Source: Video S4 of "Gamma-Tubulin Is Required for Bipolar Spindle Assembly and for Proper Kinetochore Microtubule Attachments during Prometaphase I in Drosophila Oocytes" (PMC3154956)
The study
Fly oocytes build their meiosis I spindle without centrosomes, and earlier work disagreed on whether the germline γ-tubulin, γTub37C, matters for it. The authors compare wild-type oocytes with oocytes from γtub37C mutant females, in fixed samples and by live imaging.

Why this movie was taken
It is one of the live recordings of prometaphase I in a γtub37C P162L mutant oocyte (a single amino-acid change in γTub37C); a wild-type oocyte was filmed for comparison. An oocyte at about stage 13 was dissected into halocarbon oil and injected with two dyes: OliGreen (yellow) labels DNA and rhodamine-conjugated tubulin (blue) labels the spindle microtubules. Single panel; each frame is a confocal projection of 10 planes 1 µm apart, one set about every 45 s. The printed clock runs from 1.76 to 36.82 min. Scale bar 5 µm. The field was re-centred during filming, so a sudden shift of the whole picture may come from the microscope.

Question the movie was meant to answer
In a living mutant oocyte, what do the spindle's shape and position and the chromosomes on it do over time?

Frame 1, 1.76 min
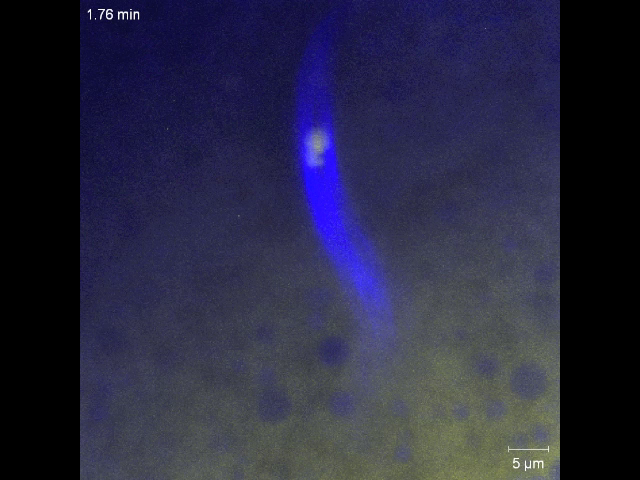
A fly oocyte in meiosis I has to separate paired homologous chromosomes using a spindle built without centrosomes. In fly oocytes generally, microtubules gather around the compacted chromosomes (the karyosome), and motors and crosslinkers then bundle them and focus two poles. During prometaphase, achiasmate chromosomes can move out toward the poles before all chromosomes congress back to the middle [PMC2615114]. γ-Tubulin, as part of ring complexes, nucleates microtubules. The experiment asks whether the germline form, γTub37C, is needed here to organise the spindle and to keep chromosomes properly attached and positioned, using the P162L mutant.

At the start, this mutant oocyte has already assembled a substantial microtubule array, so the mutation has not abolished microtubule assembly, though residual γTub37C function or other nucleation pathways could account for that. The rhodamine-tubulin forms one very long, bowed bundle, 4–5 µm wide, with more than 40 µm of it in view; wild-type spindles at about this stage average 19 µm [PMC4154291]. One end fades gradually into a faint tail instead of tapering to a sharp pole, and the other leaves the field, so the chromosomes' place along the whole spindle cannot be judged. The chromosomes form a single compact, two-lobed mass about 5 µm long inside the bundle. Tubulin is two to three times brighter beside them in the half that lies fully in view, so the two half-spindles look unequal. One frame cannot show whether this asymmetry is stable.

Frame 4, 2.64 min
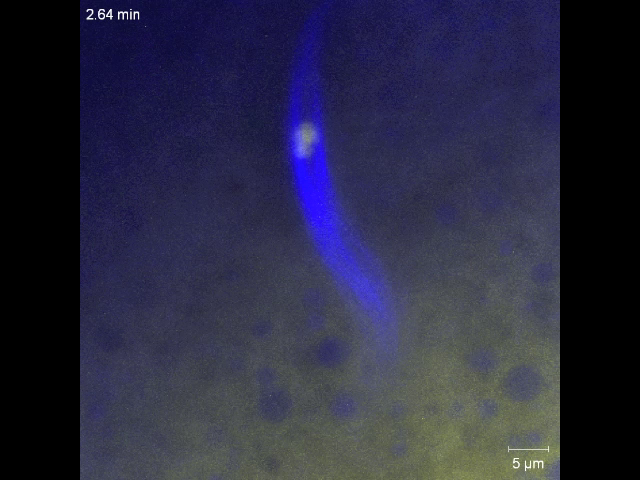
The spindle and its chromosomes shift together through the cytoplasm, with little sign that the chromosomes are travelling along the microtubules. Over 0.9 min the chromosome-bearing stretch moves sideways by about 1.6 µm, while the nearby droplets move less and the far end of the long half-spindle stays roughly in place, so the bundle pivots or bends slightly. Motor forces on the spindle or local cytoplasmic flow could both do this; one interval cannot separate them.

The chromosomes remain one compact two-lobed mass, and the long half keeps the denser tubulin, so the asymmetry persists for now. In the opposite half, microtubules now resolve into two strands flanking a dimmer core, and this half narrows as it leaves the field. That suggests laterally bundled fibres running past the chromosomes, although a small focus change could reveal the same structure. No focused pole is visible at either side.

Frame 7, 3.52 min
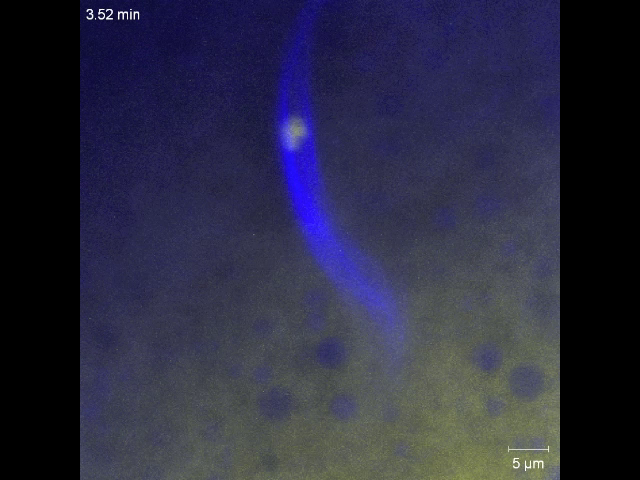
The spindle keeps swinging and bowing through the cytoplasm, and its chromosomes are carried along with it. The chromosome-bearing stretch moves another 1.6 µm or so, mostly sideways in the same direction as before, while the far part of the long half-spindle shifts about 1 µm the opposite way. Several droplets near that far end barely move, so bulk flow dragging everything together is less likely. Forces acting on the spindle itself, such as microtubule sliding or motors pulling against the surrounding cytoplasm, probably contribute, though local flow near the chromosomes remains possible.

The chromosomes stay in one compact mass. They also lie slightly farther from the bend in the long half, which could mean elongation of this half, slippage toward the opposite half or a tilt in depth. In the long half beside the chromosomes, tubulin is now clearly denser along the outer side of the bow, with a fainter strand opposite, consistent with incompletely merged lateral bundles.

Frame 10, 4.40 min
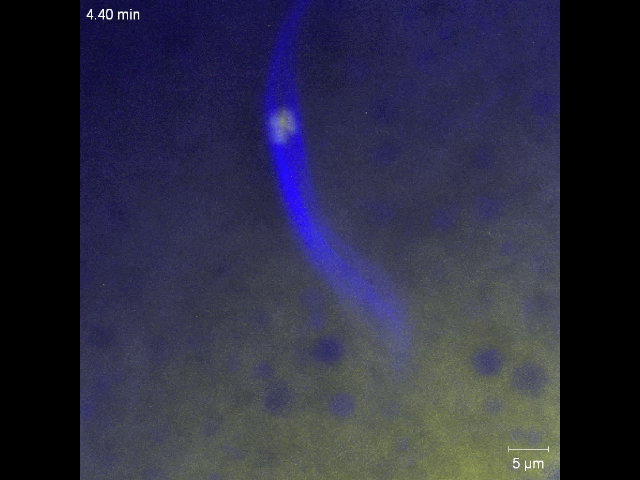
The spindle continues to rotate and bow without reversing, so this looks like sustained reorientation and not jitter. The chromosome-bearing stretch moves about 1.7 µm in 0.9 min, similar to the last two intervals, while the far part of the long half-spindle edges under 1 µm the other way. Droplets near that far end again shift less, which favours motors or microtubule sliding acting on the spindle, although flow around the chromosomes is not excluded.

The chromosomes also advance slightly toward the opposite half, and their straight-line distance from the far part of the long half grows by roughly 1.5 µm. The long half may be elongating or unbending, or its end may simply be tilting within or out of the stack; true sliding of chromosomes along microtubules is not shown.

The chromosomes remain one mass, but a notch on its inner side is clearer, probably from rotation or slight loosening between lobes. No chromosome has separated, and tubulin stays denser in the long half.

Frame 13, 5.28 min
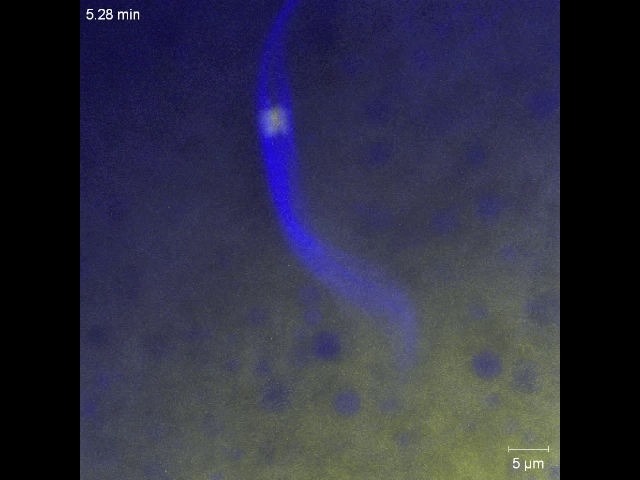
The spindle is now bending into a shallow S as well as swinging. Its chromosome-bearing stretch moves another 1.2 µm or so in the same direction, the bend in the long half sharpens, and the faint far end hooks more strongly. Droplets level with the chromosomes drift the same way by up to about 1 µm, whereas those near the far end barely move or edge the opposite way. This pattern suggests that shearing cytoplasm deforms a flexible bundle, so I gave flow too little weight earlier; motors or microtubule sliding may still add to the motion.

The chromosomes remain together. Their mass looks shorter and blockier, about 4 µm long, and the notch has faded, which fits rolling or tilting better than progressive loosening between lobes. In the half opposite the long one, two microtubule strands again flank a dim core and converge outward, strengthening the case for real lateral bundles that narrow toward the edge of the field.

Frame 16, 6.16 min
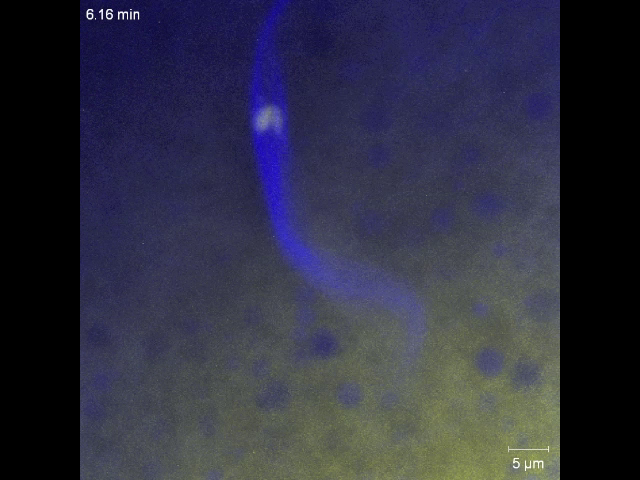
The S-bend deepens while the chromosome-bearing stretch slows to about 0.9 µm over 0.9 min. The middle of the long half flattens away from the chromosomes as its outer hook swings about 1 µm outward. Several droplets level with the chromosomes drift the same way by about half a micrometre, while one below the bend moves 1 µm toward the spindle as the bundle bows toward it. Flow may therefore carry the chromosome-bearing stretch part of the way, but it does not explain the opposed bowing, so internal sliding or growth bending a flexible, partly anchored bundle probably contributes.

The distance from chromosomes to hook does not shrink as the curve deepens; the visible arc of the long half grows from about 41 to 44 µm. Microtubule growth or sliding could do this, as could the tail tilting into the stack.

The chromosomes remain one mass, now horseshoe-shaped, with a notch opening toward the long half. The notch's return fits rolling, though chromosome arms pulled toward that side are possible; none has separated. The paired strands beyond the chromosomes persist.

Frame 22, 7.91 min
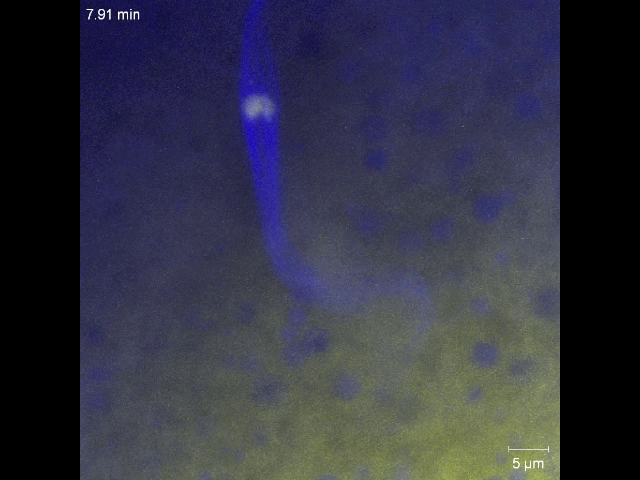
The spindle's long half is lengthening and buckling at once. In 1.75 min its visible arc, traced from the chromosomes to the faint tail, grows from about 44 to 51 µm, while the stretch beside the chromosomes straightens and the elbow and flattened part beyond it push away from them. Tilting out of the imaged depth would shorten the arc in projection, so microtubule growth or sliding within the bundle probably contributes, although the tail coming into the stack could add length. Droplets below the elbow drift about 1 µm toward it, so simple carriage by flow again fits poorly. Tubulin is about three times weaker beyond the elbow than beside the chromosomes, as expected if the bundle thins while it is drawn out; partial exit from the imaged depth or local depolymerisation could add to this.

The chromosomes move nearly 2 µm with their spindle segment and stay together. Their mass has turned into a more symmetric horseshoe, with both lobes side by side across the spindle. Two tubulin strands now run from near these lobes into the long half, perhaps attached to them, though attachment cannot be resolved.

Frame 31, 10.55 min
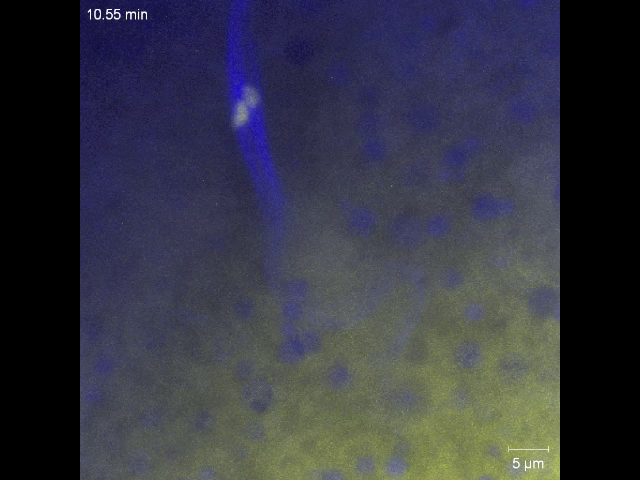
The chromosome mass is reorganising within the spindle: its two lobes, side by side across the bundle at 7.91 min, have swung into an oblique line, one displaced toward each half-spindle on opposite sides. The turn starts as a slight tilt, is clear by 9.67 min, and by 10.55 min a distinct cleft divides the lobes, whose centres lie about 2.5 µm apart. They still touch, so this is not separation. Unequal microtubule forces on the two lobes could shear the mass this way, perhaps pulling them toward opposite poles; the spindle rolling about its long axis could also expose the cleft. The narrower bundle fits rolling, but rolling alone hardly explains the shift along the spindle.

The spindle's sideways drift has slowed to under 1 µm/min. The long half reaches its greatest visible length, about 56 µm from the chromosomes, at 9.67 min; by 10.55 min its elbow has almost faded out while the hook beyond remains faintly visible. A middle stretch fading between two visible parts fits the elbow dipping out of the imaged depth, since nearby droplets stay sharp, but thinning or depolymerisation of that stretch is possible.

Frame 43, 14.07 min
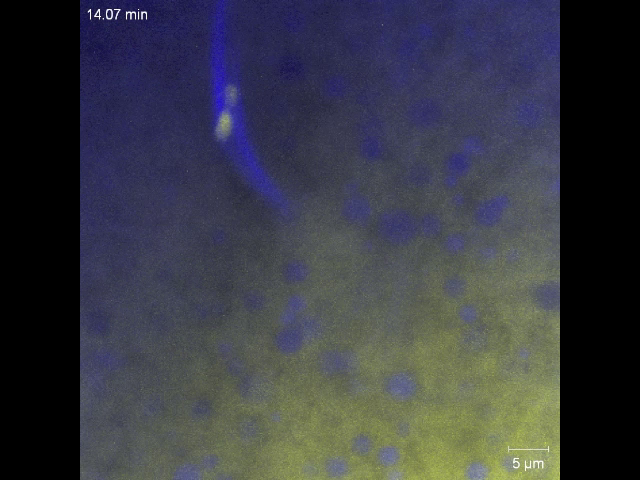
The chromosome mass is being drawn out along the spindle, so the oblique split at 10.55 min was the start of a real rearrangement. The lobe centres move from about 2.5 to nearly 4 µm apart, mostly in the first 1.8 min. Spindle rolling cannot explain this lengthwise spread, and changing tilt alone probably cannot. One lobe shifts toward the long half along the bundle's outer edge; the other, dimmer and perhaps deeper, lies near the opposite edge. They are now barely connected, at most by a narrow bridge. Unbalanced microtubule pulling or weak cohesion among bivalents could cause this; the lobes look too large to be only the tiny fourth chromosomes, and whether homologs have separated is unknown.

The spindle drifts more slowly, about 0.6 µm/min, while its long half swings outward and now ends visibly only about 13 µm from the chromosomes. A faint remnant of the earlier hook stays nearly where it was, some 15 µm beyond that end, as the connecting stretch disappears. Other droplets come into focus at the same time, so tilt or refocusing is plausible, but breakage or depolymerisation of the connecting stretch would look the same.

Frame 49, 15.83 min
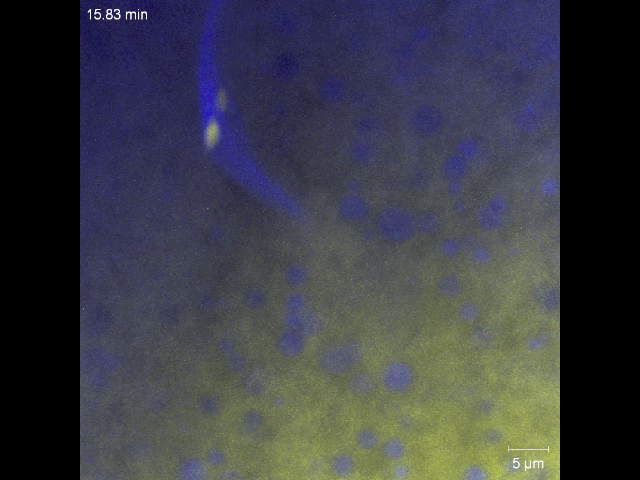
The spindle is kinking at the chromosomes, with the mass now lying along the outside of the bend. The larger lobe moves about 1.7 µm outward while the visible end of the long half shifts a similar distance the other way, and nearby droplets move less than 1 µm. Opposed motion within one bundle fits sliding or growth bending a flexible spindle better than simple carriage by flow. The visible long half is about 1.5 µm longer, although its end fades and may be tilting back into the stack.

The two chromosome lobes remain apart, with centres slightly farther from each other (just over 4 µm), so their separation has nearly stalled but not reversed. The smaller lobe narrows and dims, probably by turning or moving deeper. A dense tubulin strand from the opposite half runs down to the larger lobe, while fainter, broader tubulin fans into the long half beyond it. This suggests loosened bundling near the chromosomes and perhaps attachment of the larger lobe to the dense strand, but neither is resolved.

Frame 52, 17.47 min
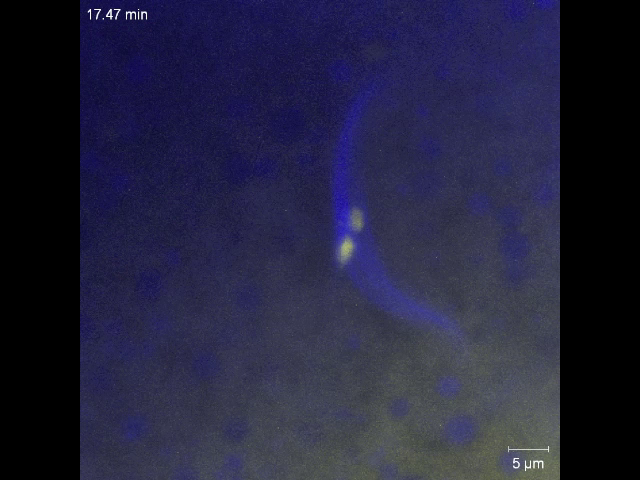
The re-centred view now shows both half-spindles, and the spindle is still one continuous, bipolar-looking array with its chromosomes near the middle of what is visible. Each visible arm runs roughly 20 µm from the chromosomes. Both arms narrow and fade outward, but neither ends in a sharply focused pole. Relative to droplets present in both views, the chromosomes have moved only about 1 µm further toward the outside of the bow in 1.6 min.

The hooked arm ends within about 2–3 µm of where it faded at 15.83 min, so the far elbow and hook, which earlier stretched some 50 µm from the chromosomes, have not come back into view. They may still lie outside the imaged depth, but breakage or depolymerisation of that outer part remains possible, and the near-equal arms may partly reflect its loss. Tubulin is now densest in the opposite half, along the outer side of the bow, the reverse of the opening frames.

The two chromosome lobes keep their oblique arrangement, about 3.5 µm apart with a clear gap, neither rejoining nor moving poleward. This is more consistent with balanced or constrained forces than with anaphase. The smaller lobe looks broader and brighter again, so its earlier dimming was probably a matter of depth.

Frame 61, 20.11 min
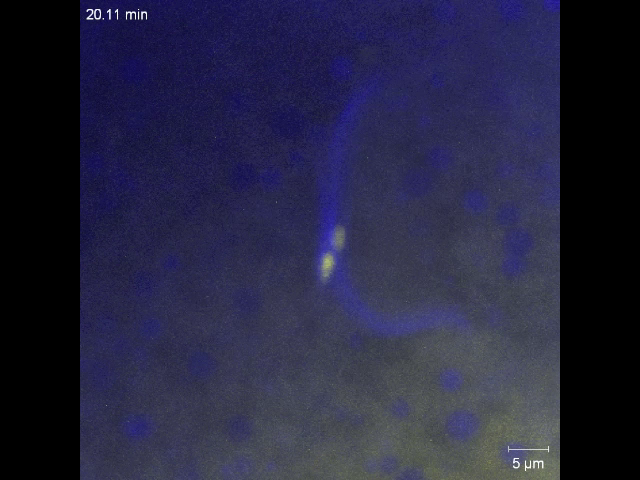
The spindle keeps bowing because its middle travels farther than its ends, which looks like a long, flexible bundle buckling between partly restrained ends. The chromosomes move about 3 µm toward the outside of the bow in 2.6 min, and the hooked arm sags into a deep U with its tip turned level. The opposite tip shifts by about 1 µm or less and the hooked tip by just under 2 µm, mostly in the first 0.9 min, while most droplets move less than about 1 µm. Bulk flow therefore explains this poorly.

Each arm's visible arc lengthens by roughly 2–3 µm, and the hooked arm narrows beside the chromosomes. Microtubule sliding or growth would probably do this, although a change in tilt could contribute. Tubulin dims gradually along both arms, which could reflect thinning or depth.

The two chromosome lobes stay oblique and are carried with the bend. Their centres lie slightly closer than before, a little over 3 µm apart, so the earlier split has not progressed toward anaphase.

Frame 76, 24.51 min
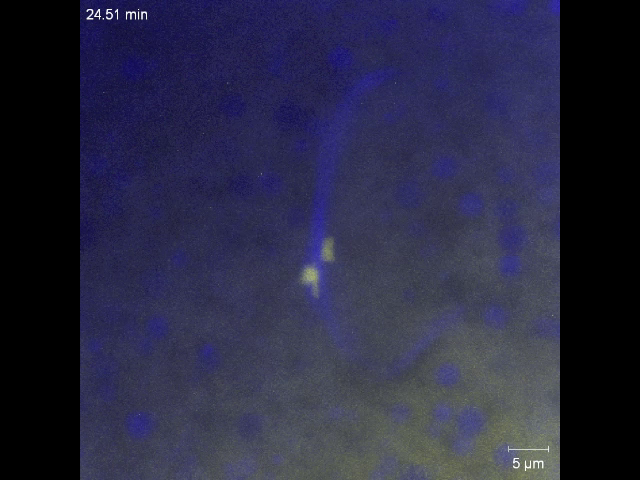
The hooked arm keeps buckling into a deeper curve, and its tubulin now becomes undetectable at the bottom of the bend. That bend sinks about 4–5 µm in 4.4 min, while the arm's tip moves about 2 µm and nearby droplets about 1 µm or less, which again favours sliding or growth over bulk flow. If the arm is still continuous, its visible arc has gained several micrometres, and the opposite arm also lengthens by about 3 µm. The bend thins and dims steadily until a gap of about 4 µm opens at 24.51 min; sinking out of the stack is the simplest explanation, but local depolymerisation or breakage is possible.

The larger chromosome lobe changes from an oval into a compact head with a thin tail, 2–3 µm long, pointing along the hooked arm. The tail is faint at 20.99 min, then persists, so it is probably a chromosome arm or small chromosome pulled by microtubules, though lobe rotation could expose it. The two main lobes draw together to just under 3 µm around 21–22 min and part again to about 3.7 µm, on opposite edges of the narrowed bundle, so they shift back and forth without poleward separation.

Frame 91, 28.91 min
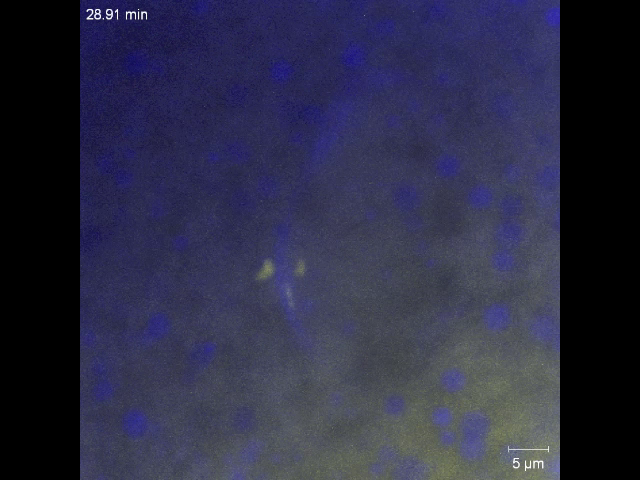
The chromosomes are now in three bodies, and the lengthwise stretch between the two main lobes has been lost. The thin tail stays against the larger lobe until about 26.3 min, then a cleft opens. By 28.91 min the tail is a separate streak inside the tubulin bundle, about 4 µm from that lobe, so my earlier view of it as simply an arm of the lobe needs revising. It may be a bivalent, or part of one, held by microtubules while the lobes shift, although a thin connecting thread could go undetected.

The two lobes remain about 4 µm apart but swing from oblique to side by side, flanking the visible tubulin. This could be congression, or rolling and tilting of the spindle, but it is not poleward separation. They seem poorly enclosed by the bundle, which probably reflects loosened lateral bundling.

The spindle's middle bows 3–5 µm further, outpacing most droplets. Its arms and DNA dim together while droplets stay bright, favouring departure from the imaged depth, with depolymerisation possible.

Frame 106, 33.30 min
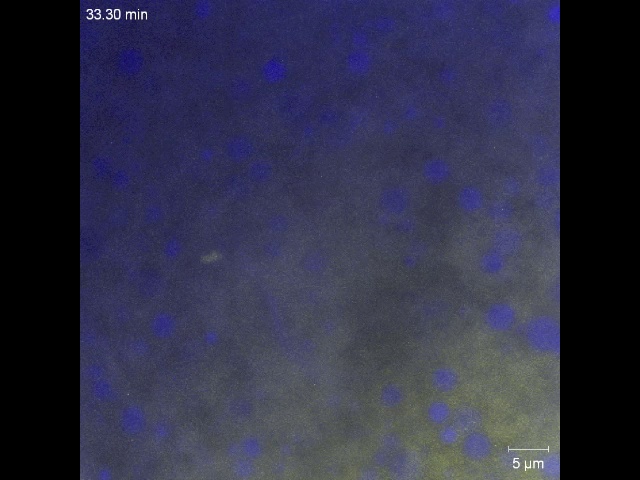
The chromosomes are coming apart: the larger lobe draws away from the other two bodies and from the visible microtubule bundle, so congression, which I allowed at 28.91 min, now looks unlikely. It travels about 7 µm toward the outside of the bow, at up to about 2 µm/min and slowing at the end, while most nearby droplets move 1.5 µm or less. By 31.55 min it is about 7 µm from the smaller lobe (from about 4) and lies outside the visible tubulin; by then the smaller lobe and streak have moved slightly closer together.

This lobe moves across the bundle and not along it, so it does not look like orderly anaphase. Fine or out-of-stack microtubules may pull it, or it may ride on a bow that has itself left the imaged depth; loss of attachment is also possible.

The visible spindle also splits in two. A gap of about 8 µm opens in the bundle between the chromosomes and the outer part of the opposite arm by 29.79 min and widens to more than 12 µm by 30.67 min, leaving a separate outer segment and a narrowing strand that still holds the streak. The smaller lobe fades first, then the streak, then both tubulin remnants. Droplets stay bright, which favours the middle of the bow sinking out of focus, but breakage or depolymerisation is not excluded.

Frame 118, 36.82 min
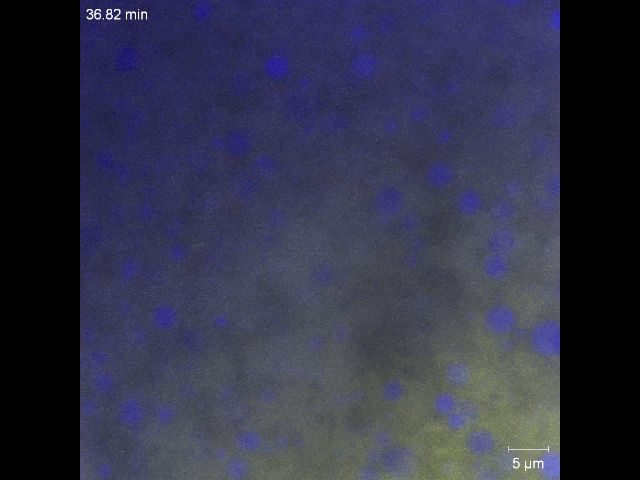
The last visible chromosome body keeps moving toward the outside of the former bow, but it slows and almost vanishes, so the end state of this meiosis is not recorded. It travels about 2 µm in 3.5 min, roughly 1 µm of it in the first 0.9 min, while the nearest droplet shifts just under 1 µm the opposite way. Local flow therefore explains this motion poorly; a spindle or fine microtubules outside the stack may still be pulling it, but no tubulin is visible around it.

The body thins from a short rod to a faint sliver, as expected if only its edge remains in the imaged depth; bleaching may add to the loss. The last tubulin strand also disappears, so continued spindle movement in depth and depolymerisation cannot be told apart.

Across the movie, this mutant's spindle stayed long and mobile and bent progressively, while its chromosomes went from one mass to separate bodies without visible orderly anaphase. Whether γTub37C loss causes this requires the wild-type comparison.

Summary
Fly oocytes build the meiosis I spindle around their chromosomes without centrosomes. Motors and crosslinkers bundle the microtubules, and balanced attachments normally hold the chromosomes near the middle. In this γTub37C P162L oocyte a long spindle already exists at 1.76 min, with one compact chromosome mass, so microtubule assembly is not abolished. From 1.76 to 14.07 min the chromosomes and their spindle segment move about 12 µm, partly with drifting cytoplasm, while the bundle bends. The long half stretches from about 36 µm in view to about 56 µm by 9.67 min; its outer part then fades and does not return. The chromosome mass turns oblique by 10.55 min and is drawn into two lobes nearly 4 µm apart by 14.07 min. Their spacing then varies between about 3 and 4 µm, with no poleward separation, while the spindle bows more deeply (20.11 min) and one arm sinks or breaks (24.51 min). A third chromosome body is distinct by 28.91 min, the visible bundle splits in two by 29.79 min, and one lobe lies well outside it by 31.55 min. Tubulin and DNA have almost vanished by 36.82 min, probably at least partly because they left the imaged depth.

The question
The movie answers it partly. The spindle stays recognisably bipolar until its middle is lost from view, but is very long and mobile, bending from a gentle bow (1.76 min) to an S (5.28 min) and a deep U (20.11 min), without sharply focused poles in view. In the study's wild-type recording, by contrast, the spindle stays a tapered 14–17 µm and the chromosomes remain one mass in its middle for 69 min. Here the chromosomes first travel with the spindle as one mass, then split along it (10.55–14.07 min), hold roughly that spacing, and finally scatter into three bodies (28.91–33.30 min) without congression or orderly anaphase. The final minutes are unclear because most of the spindle is no longer visible. A second recording of the same mutant also shows a frayed spindle, up to about 30 µm long, and chromosomes that come apart, but single oocytes cannot show that the mutation causes this; more oocytes and rescue are needed. Another γTub37C mutant also forms bipolar spindles, some frayed or with split poles [PMC3022845].

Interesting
1. The spindle seems to lengthen and buckle between partly restrained ends. From 17.47 to 20.11 min its middle moves about 3 µm while its tips move about 1–2 µm and most droplets about 1 µm or less, and by 24.51 min the two visible arms together have grown from about 38 to 53 µm. Sliding or growth may be lengthening a flexible bundle; reduced kinesin-13, which normally disassembles microtubule ends, gives long spindles in other fly oocytes [PMC4154291]. Confidence is moderate, since depth changes apparent length. Deeper stacks with photobleached marks on tubulin would separate sliding, growth and tilt.

2. One chromosome lobe leaves the visible bundle sideways (28.91–33.30 min), at up to 2 µm/min. It may have lost normal attachment, or be carried by microtubules outside the stack. Confidence is high for the movement, low for the cause. Kinetochore and centromere markers in deeper stacks would test attachment and show whether homologs have separated.

3. Tubulin resolves into strands flanking a dim core (5.28 min), and later the lobes sit at the bundle's edges (14.07, 20.11 min). Lateral crosslinking may be weak near the chromosomes. Confidence is low to moderate. Super-resolution imaging of microtubules and crosslinking motors such as Ncd, alongside wild type, would test this.

